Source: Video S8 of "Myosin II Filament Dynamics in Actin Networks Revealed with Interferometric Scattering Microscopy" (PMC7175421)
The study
The authors build a minimal acto-myosin network from purified chicken actin and muscle myosin II filaments. The actin is tethered to a supported lipid bilayer on glass by a linker protein (HKE). There are no cells. They film it label-free by iSCAT at room temperature, starting from about 100 µM ATP.

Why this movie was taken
It illustrates the automated single-particle tracking of myosin II filaments. Single greyscale panel, no fluorescence: grey level is interferometric contrast, which depends on mass, and scattering filaments have negative contrast (dark). Myosin II filaments average about 0.5 µm long and scatter more than single actin filaments. In the matching figure a purple circle marks the current detection and a cyan line its trace; neither is seen in the first or last frame. Static signal was probably removed by median subtraction, which can leave bright areas. Printed clock 0 to 12 s, 61 frames, about 0.2 s apart. Scale bar 1 µm. Time after myosin addition is not stated. The video number is inferred from file order and text.

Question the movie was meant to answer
How do the position and orientation of an individual myosin II filament change over time?

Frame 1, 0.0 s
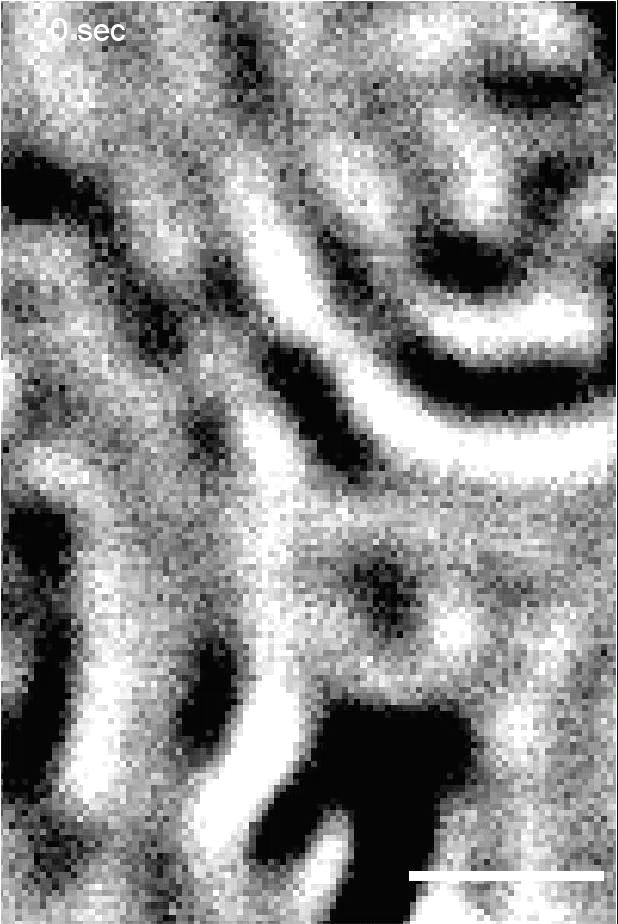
This is a cell-free contractile system: actin filaments tethered by HKE to a fluid lipid bilayer, with muscle myosin II filaments acting on them. Each myosin filament is bipolar, with heads at both ends and a bare tail shaft between. Muscle myosin heads bind actin only briefly in each ATP cycle, so a filament stays attached and moves only because many heads take turns pulling toward actin barbed ends. If its two ends engage differently oriented actin filaments, it can slide them, stall in a tug-of-war or swivel. ATP started near 100 µM and is consumed, and heads are known to hold actin longer as it falls. Tracking one filament's position and angle should show which behaviour occurs.

At 0 s, protein mass is unevenly distributed. Several compact, strongly scattering rods, roughly 0.5–0.8 µm long, are probably individual myosin filaments, lying at different angles. Long curved bands are probably actin bundles, perhaps carrying myosin, and the large forked mass probably combines several filaments. Bright bands need not be extra material; background subtraction can leave them where mass was present at other times. One frame cannot show which rods are moving, and no track is marked yet.

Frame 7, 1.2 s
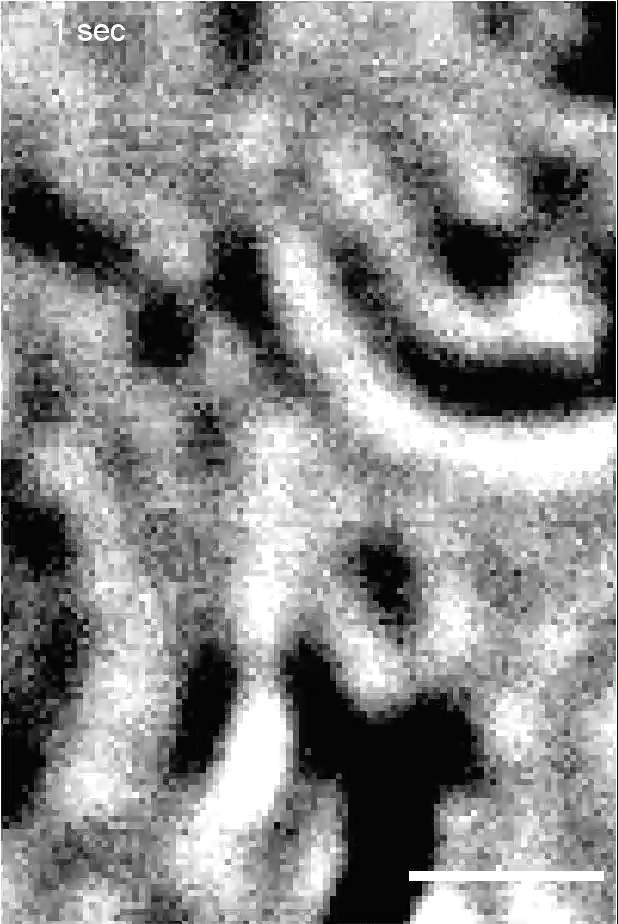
Some myosin filaments are now moving processively along actin while neighbours stay engaged in place. The diagonal rod near the centre shifts about 0.7–0.8 µm along its own long axis in 1.2 s, roughly 0.6 µm/s. Such directed, lengthwise travel suits heads walking along an actin track better than free diffusion, and the speed is plausible for muscle myosin short of saturating ATP. Midway the rod looks about 1 µm long, then its rear fades while mass remains at the front, now at a steeper angle. Two filaments overlapping on one track, one of them then leaving, could also explain this.

A rod-like arm on the forked mass also moves past its flank, supporting the idea that several filaments make up that mass. The isolated rod above it and the one beside it barely move, perhaps held by opposing pulls or slowly cycling heads. The large curved band keeps its path, as an actin bundle would. No track is marked yet.

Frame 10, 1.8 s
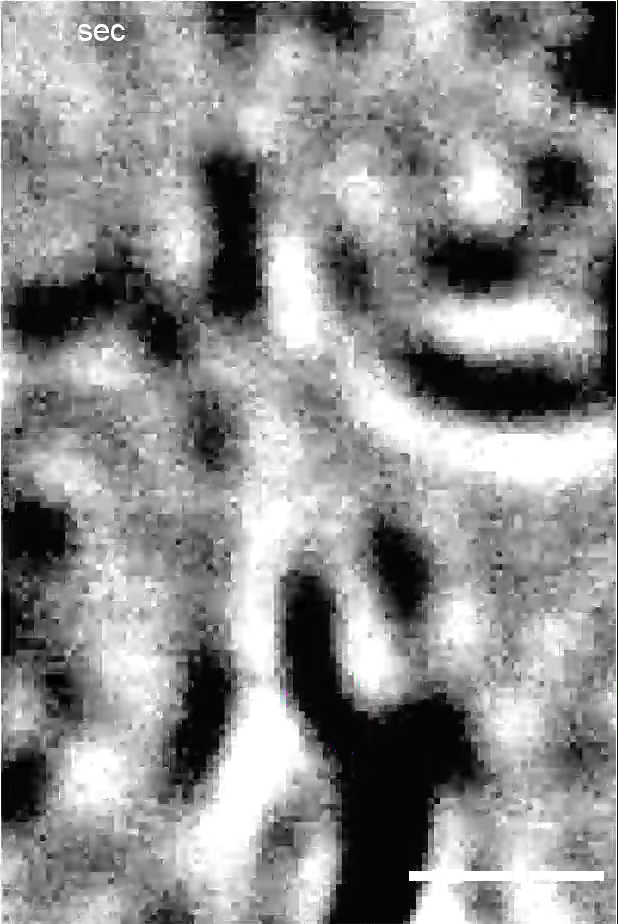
Individual myosin filaments now show both translation and swivelling, as expected for bipolar motors whose two ends can engage independently. The central filament keeps travelling in the same direction, its leading end advancing about 0.4 µm in 0.6 s (roughly 0.7 µm/s). It also turns until upright, perhaps following a curved actin track or being pulled at one end by a second filament. Its faint trailing tail disappears, and a distinct rod of about 0.8 µm remains, favouring one persistent filament.

The filament to its left behaves differently. Between 1.4 and 1.6 s its far end swings about 0.5 µm, while the end beside the compact mass stays close to its place. That abrupt pivot probably means the far heads released or were pulled onto another actin filament while the near heads held on.

The forked mass's arm extends about 0.35 µm, so sliding continues there, while the isolated rod above stays put. One limb of the curved band weakens, so the band may include mobile myosin rather than only a stable bundle.

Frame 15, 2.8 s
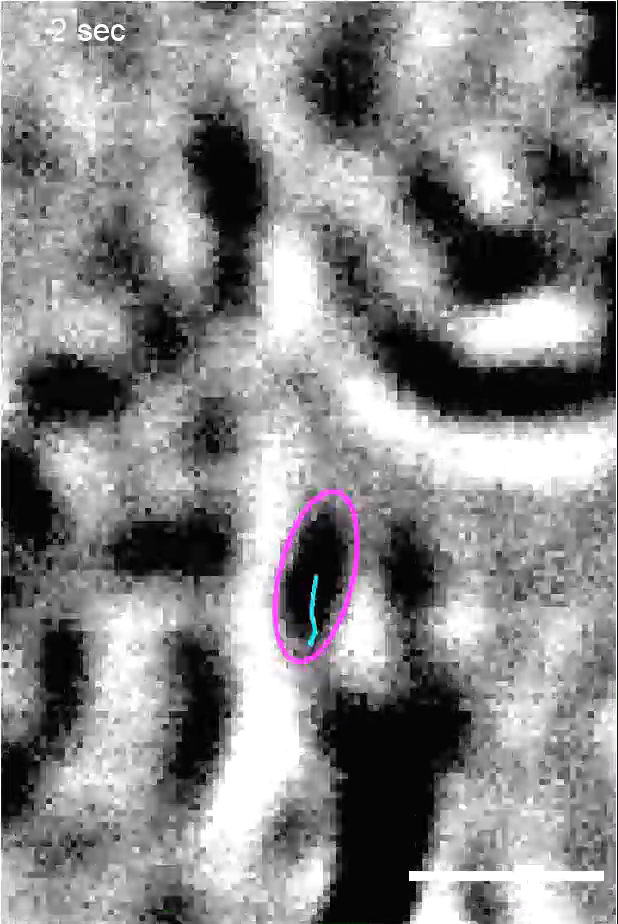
A single myosin filament has now walked clear of the crowded mass while turning, the behaviour the tracking was meant to capture. The circled filament was the mass's sliding arm, so it was indeed a separate filament. Its leading end advances about 0.3 µm in 1 s, its rear leaves the mass, and its axis rotates roughly 20°. The track covers about 0.35 µm in 0.8 s (0.4 µm/s), though early positions may be biased while its rear still merged with the mass. Heads probably keep walking along a gently curving actin path, with the freed rear swinging into line.

Beside it, a filament absent at 2.0 s appears at 2.2 s, probably binding from solution. It swivels from steep to nearly perpendicular to the tracked filament by 2.6 s, then holds still, as if one end bound first and the other then caught actin.

The previously fast central filament slows to roughly 0.2 µm/s, perhaps under opposing load. Another rod appears near the curved band and draws closer to it, supporting mobile myosin there.

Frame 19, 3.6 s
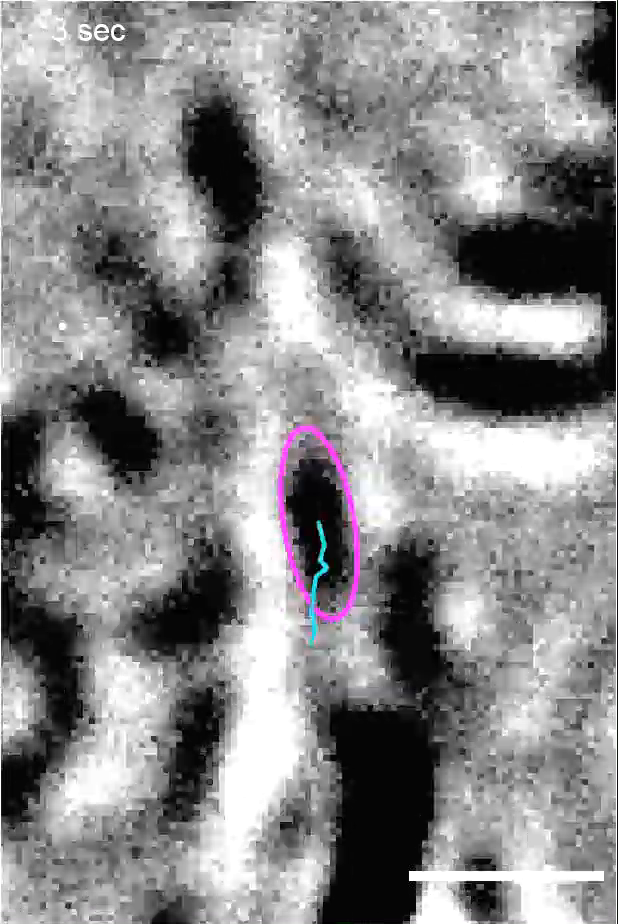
The tracked myosin filament keeps walking away from the crowded mass, but its angle changes in both directions, so its two ends are probably steered by more than one actin filament. Its track advances about 0.28 µm in 0.8 s (roughly 0.35 µm/s on average, slowest near 3.2 s). The axis leans toward the right-hand neighbour at 3.0 s, then swings back through upright to the opposite tilt by 3.6 s, about 35° in all. Part of that first lean may be a fitting error, because the two filaments nearly merge then.

That neighbour is the isolated rod that has sat above the mass since the start. It joins the mass at 3.0 s and is nearly separate again by 3.6 s, now about 0.75 µm long and roughly 0.2 µm nearer, while the mass loses its adjoining shoulder. A filament from the mass has probably slid out and overlapped it.

The filament lying across from the track was only briefly stable: it tilts, returns, then tilts again and shifts, its far end moving more, suggesting repeated release and recapture. Another filament beyond it turns about 45° and moves some 0.3 µm. The curved band loses its near limb and straightens, further supporting mobile myosin there. The once-fast central filament, ahead of the track, nearly stops but stays bound.

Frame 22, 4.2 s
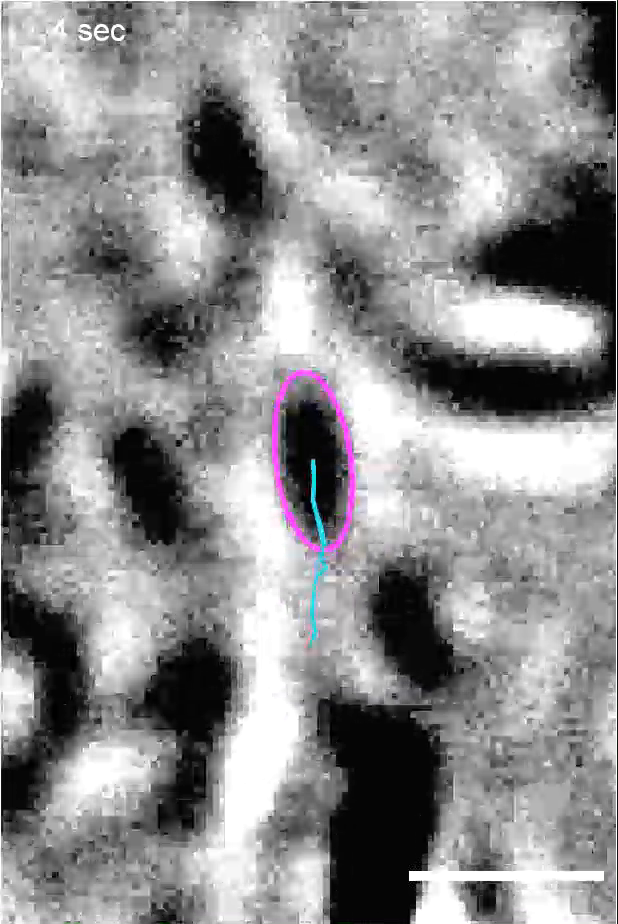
The tracked myosin filament now runs straight and fast, as if its heads were pulling mainly on one actin track with less opposition from the other end. Its centre advances about 0.32 µm in 0.6 s, in nearly equal steps (roughly 0.5 µm/s), while its axis stays within a few degrees. It had already reached this speed by 3.6 s, while still swinging back, so release from a competing actin filament is possible but the end of swivelling did not by itself set the speed.

The rod farther to its left travels about 0.3 µm the opposite way while turning steeper by some 20°. Two-way traffic is expected if tethered actin has mixed polarity, since muscle myosin heads walk toward barbed ends.

The crosswise filament shifts about 0.4 µm largely sideways, then merges with the rod beyond it. Heads walking along a track parallel to its shaft would not produce that, so its ends are perhaps pulled by crossing actin, or the actin itself is sliding on the fluid bilayer. The right-hand neighbour pivots near the mass with little net travel. The former central filament has halted ahead of the track, still bound.

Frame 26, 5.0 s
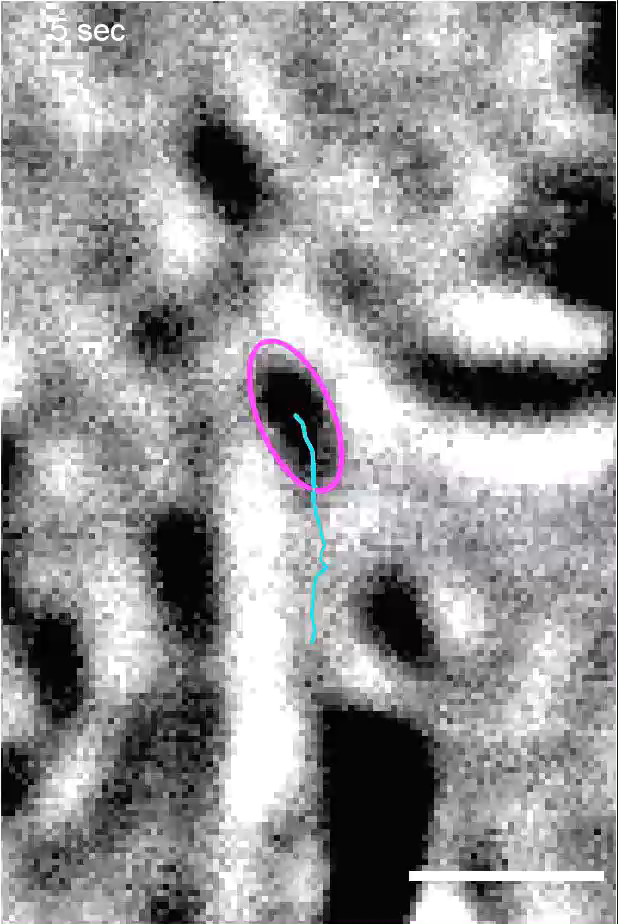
The tracked myosin filament keeps walking but slows again, which fits renewed sideways or opposing pull from a second actin filament. Its centre advances about 0.25 µm in 0.8 s (0.3 µm/s, down from 0.5). Its axis tips by roughly 15°, mostly in the first 0.2 s, and its path then bends the same way. It stays slow after the axis settles, so turning alone does not explain the drag, and a bend in a single actin track could explain the turn.

The rod to its left still travels the opposite way, now faster: about 0.5 µm (0.6 µm/s). It first tilts further, then swings nearly upright.

The merged filaments below it resolve into one oblique rod that slides away from the approaching filament. Between 4.8 and 5.0 s that rod fades into a diffuse streak pointing along its own heading. Its heads may have let go, or it may have moved fast enough to blur. The arc at the left edge becomes one rod about 0.55 µm long, so it was at least partly myosin. The right-hand neighbour shortens at 4.4 s to about its earlier length, probably losing the filament that overlapped it. The former central filament stays bound in place.

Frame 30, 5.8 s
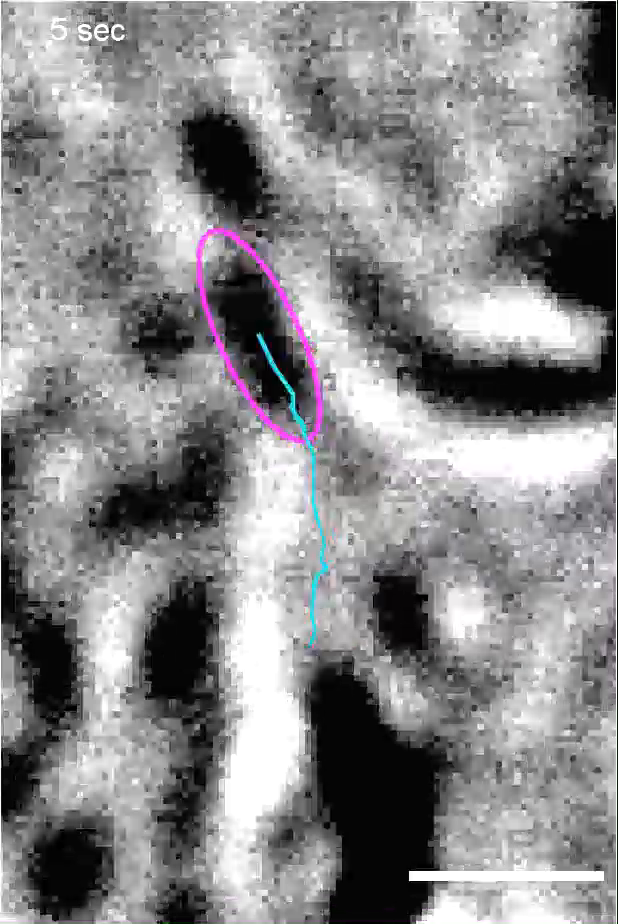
The tracked myosin filament makes its fastest run as its axis swings back into line. Its axis first tips roughly 15° further while its centre advances only about 0.1 µm in 0.4 s. It then swings back by 10° or more and covers about 0.35 µm in 0.4 s, at 0.8–0.9 µm/s, which suits release of heads pulling toward a competing actin filament. Some of that speed may be apparent: the front extends before the rear follows and the rod looks longer, so motion blur or a second weak scatterer could shift the fitted centre. The filament now retraces, within about 0.1 µm, the route the central filament walked in the first second, so both probably used the same actin track. That filament stays bound ahead, and the gap is closing.

The rod to the left keeps travelling the opposite way, at about 0.5 µm/s, and turns through upright to the opposite tilt. Behind it, a faint crosswise band appears, perhaps a newly arriving filament or shifted actin. The streak left by the vanished rod moves on about 0.7 µm and becomes a distinct body by 5.4 s, so that rod probably slid away quickly rather than detaching.

A new tip, about 0.25 µm long, grows from the crowded mass toward the start of the track, suggesting another filament is sliding out along the same or a neighbouring actin path.

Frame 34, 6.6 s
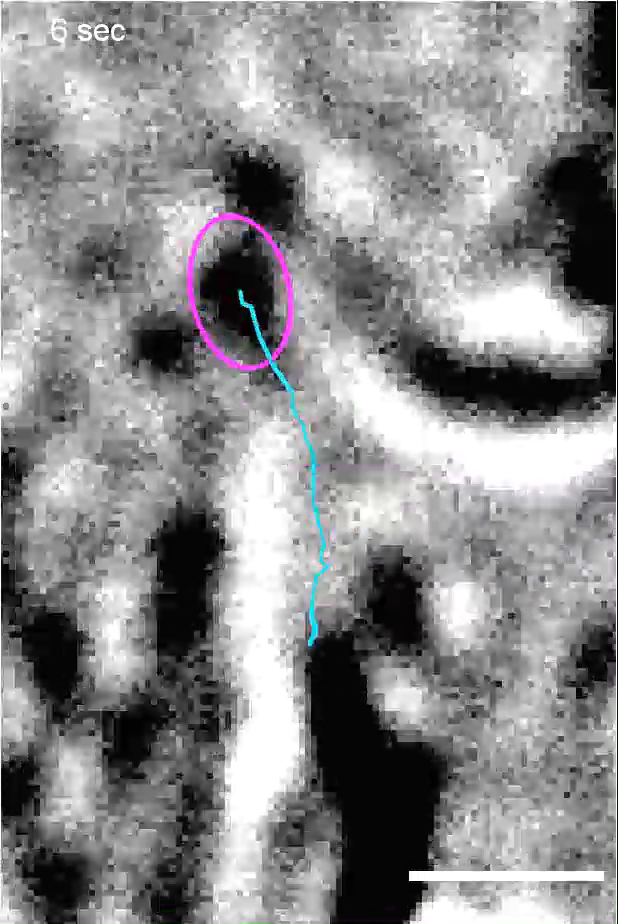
A newly arrived myosin filament now aligns itself with an actin path and starts along it. The faint crosswise band behind the left-hand rod darkens and swings about 60° in 0.4–0.6 s, then moves as a steep rod at about 0.5 µm/s along the route its predecessor took. This favours a landing filament over shifted actin: probably one end bound first, then heads at the other end caught the same track. The predecessor keeps travelling that way at about 0.6 µm/s while fading, so it may be partly detaching.

The tracked filament slows to roughly 0.3 µm/s overall, with most of its advance before 6.2 s. Its rear fades, leaving a shorter, rounder body nearer upright, so a second scatterer may indeed have exaggerated its earlier length and speed. Its angle is less certain now.

It has closed to about 0.6 µm, centre to centre, behind the former central filament, which had walked this route and then sat halted for more than 2 s. From 6.0 s that leader shifts about 0.25 µm, sideways and slightly back toward it. Both may be pulling on shared actin, adding load, though the leader could simply have begun moving again.

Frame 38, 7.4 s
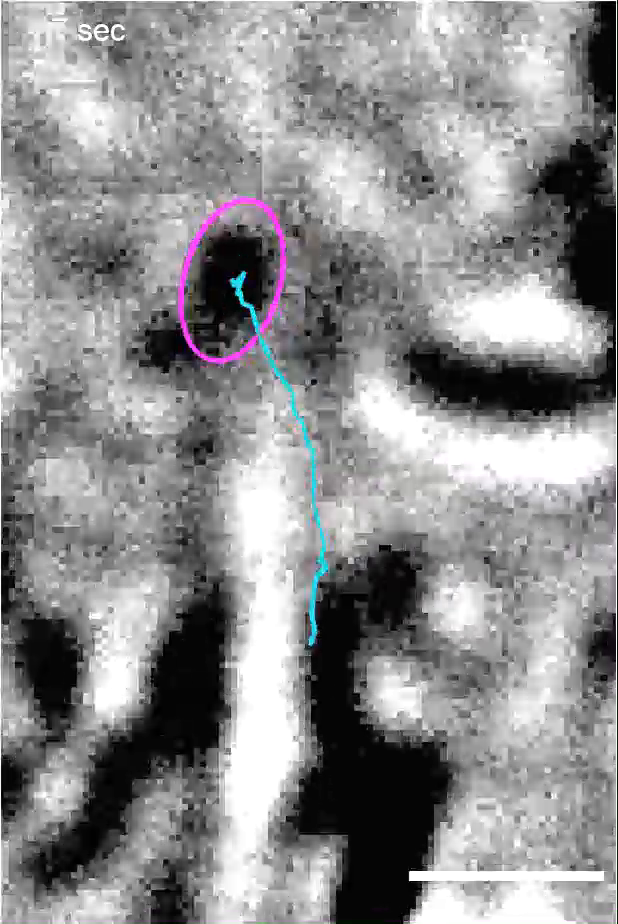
The tracked myosin filament has stalled, staying bound without travelling, as expected if its ends pull against each other or are held by slowly cycling heads. Its centre moves only about 0.1 µm, and its track folds into a small tangle. The leading filament weakens, drifts further sideways and meets it by 7.0 s. By 7.4 s a faint patch lies behind the tracked filament on the same side, so the leader may be passing back along it, although detachment is also possible. The stall outlasts this encounter, so blockage by the leader cannot be its only cause. The fitted axis swings to the opposite tilt, but the merger, then contact with a small neighbour behind, makes the rotation uncertain.

The left-hand follower speeds up to roughly 0.7 µm/s until 7.0 s, then nearly stops. Its predecessor is compact and distinct again by then, so it was not lost. Scattering there falls between 6.6 and 6.8 s and rises abruptly between 7.0 and 7.2 s, when the pair joins into a band that reaches about 1.6 µm, too long for one average filament. Probably further myosin landed on a shared actin track, or material that had lifted returned; actin drawn into a bundle could contribute. A side arm appears on the crowded mass at the same step, while its sliding tip extends further along the start of the track.

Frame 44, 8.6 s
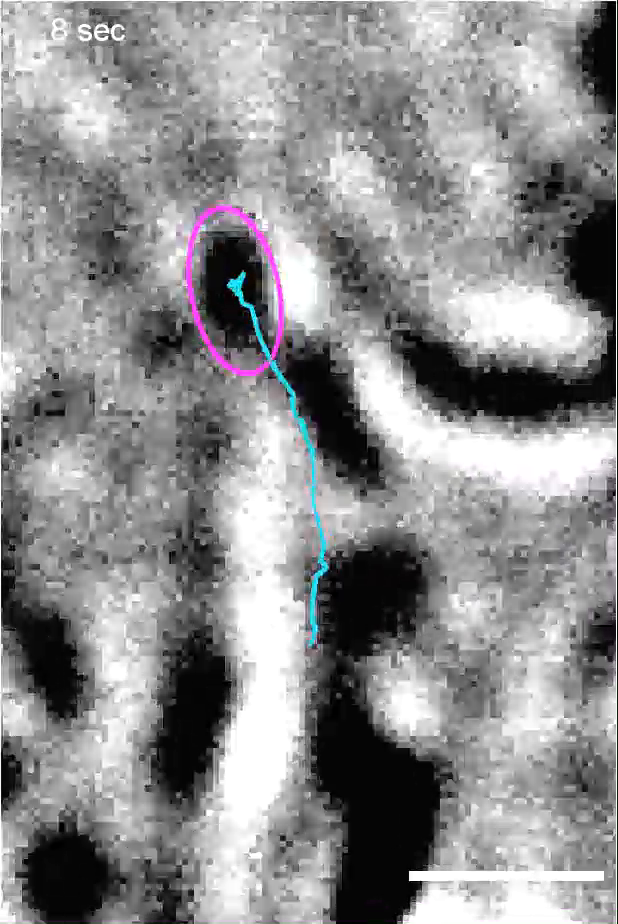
The tracked myosin filament remains stalled but still pivots, as expected if its ends are held by opposing pulls while one end can shift. Its centre moves less than about 0.1 µm in 1.2 s, while its fitted axis passes from one tilt through upright to the opposite tilt, most clearly by 8.6 s. The small neighbour fades, so contact with it explains less of this turn, although the body is short and its angle uncertain.

Behind it, the faint patch darkens into a streak from 7.6 s and sharpens by 8.4 s into a 0.8 µm rod, which turns about 30° and moves some 0.3 µm away. The scatter had passed from the leader's old site down to here, so this is probably the same filament running back past the tracked one, either pulled toward an opposite barbed end or loosely held and diffusing. A fresh landing is still possible. It settles within about 0.1 µm of where the central filament began, at nearly the same angle.

The long left-hand band kinks, then splits by 8.2 s into two rods. That favours transiently overlapping myosin over a lasting actin bundle. The follower slows to about 0.2 µm/s; its partner turns round and compact, perhaps tilting off the bilayer. The crowded mass's sliding tip merges with the right-hand neighbour into one compact body, joined to the mass by a thinning stem, while the side arm draws back in.

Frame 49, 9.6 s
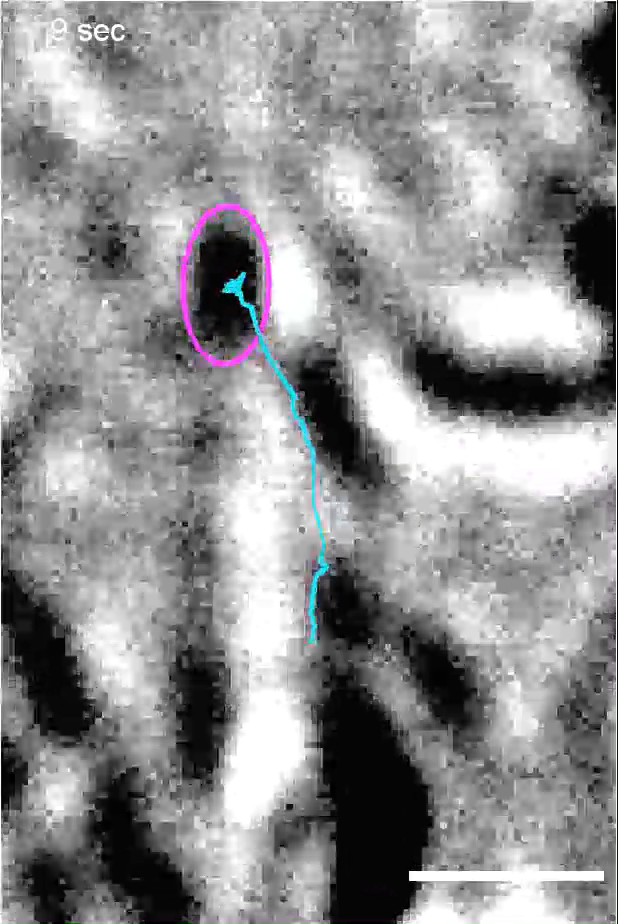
The tracked myosin filament remains stalled, and its apparent pivoting now looks less like swivelling. Its dense core stays put and near upright, while the fitted axis flips to about 30° and back within 0.4 s. The fit tilts and lengthens when a faint scatterer at its rear flank darkens, so this rotation, and perhaps part of the earlier pivoting, is probably a fitting error from a weak neighbour. The filament that settled behind it has also nearly stopped.

Elsewhere, motors keep rearranging. The body beside the start of the track stretches into an arc by 9.2 s, then resolves into a rod about 0.5 µm long, leaving a fainter remnant. The rod slides away along the flank of the crowded mass, roughly 0.5 µm in all, as expected if the body held two overlapping filaments, the right-hand neighbour and the one that slid out of the mass.

The left-hand follower first advances, then blurs into a diffuse band joined to its partner at 9.2 s. By 9.6 s a narrow upright rod and an oblique one ahead remain, probably after release and rebinding or a new landing; their identities are uncertain.

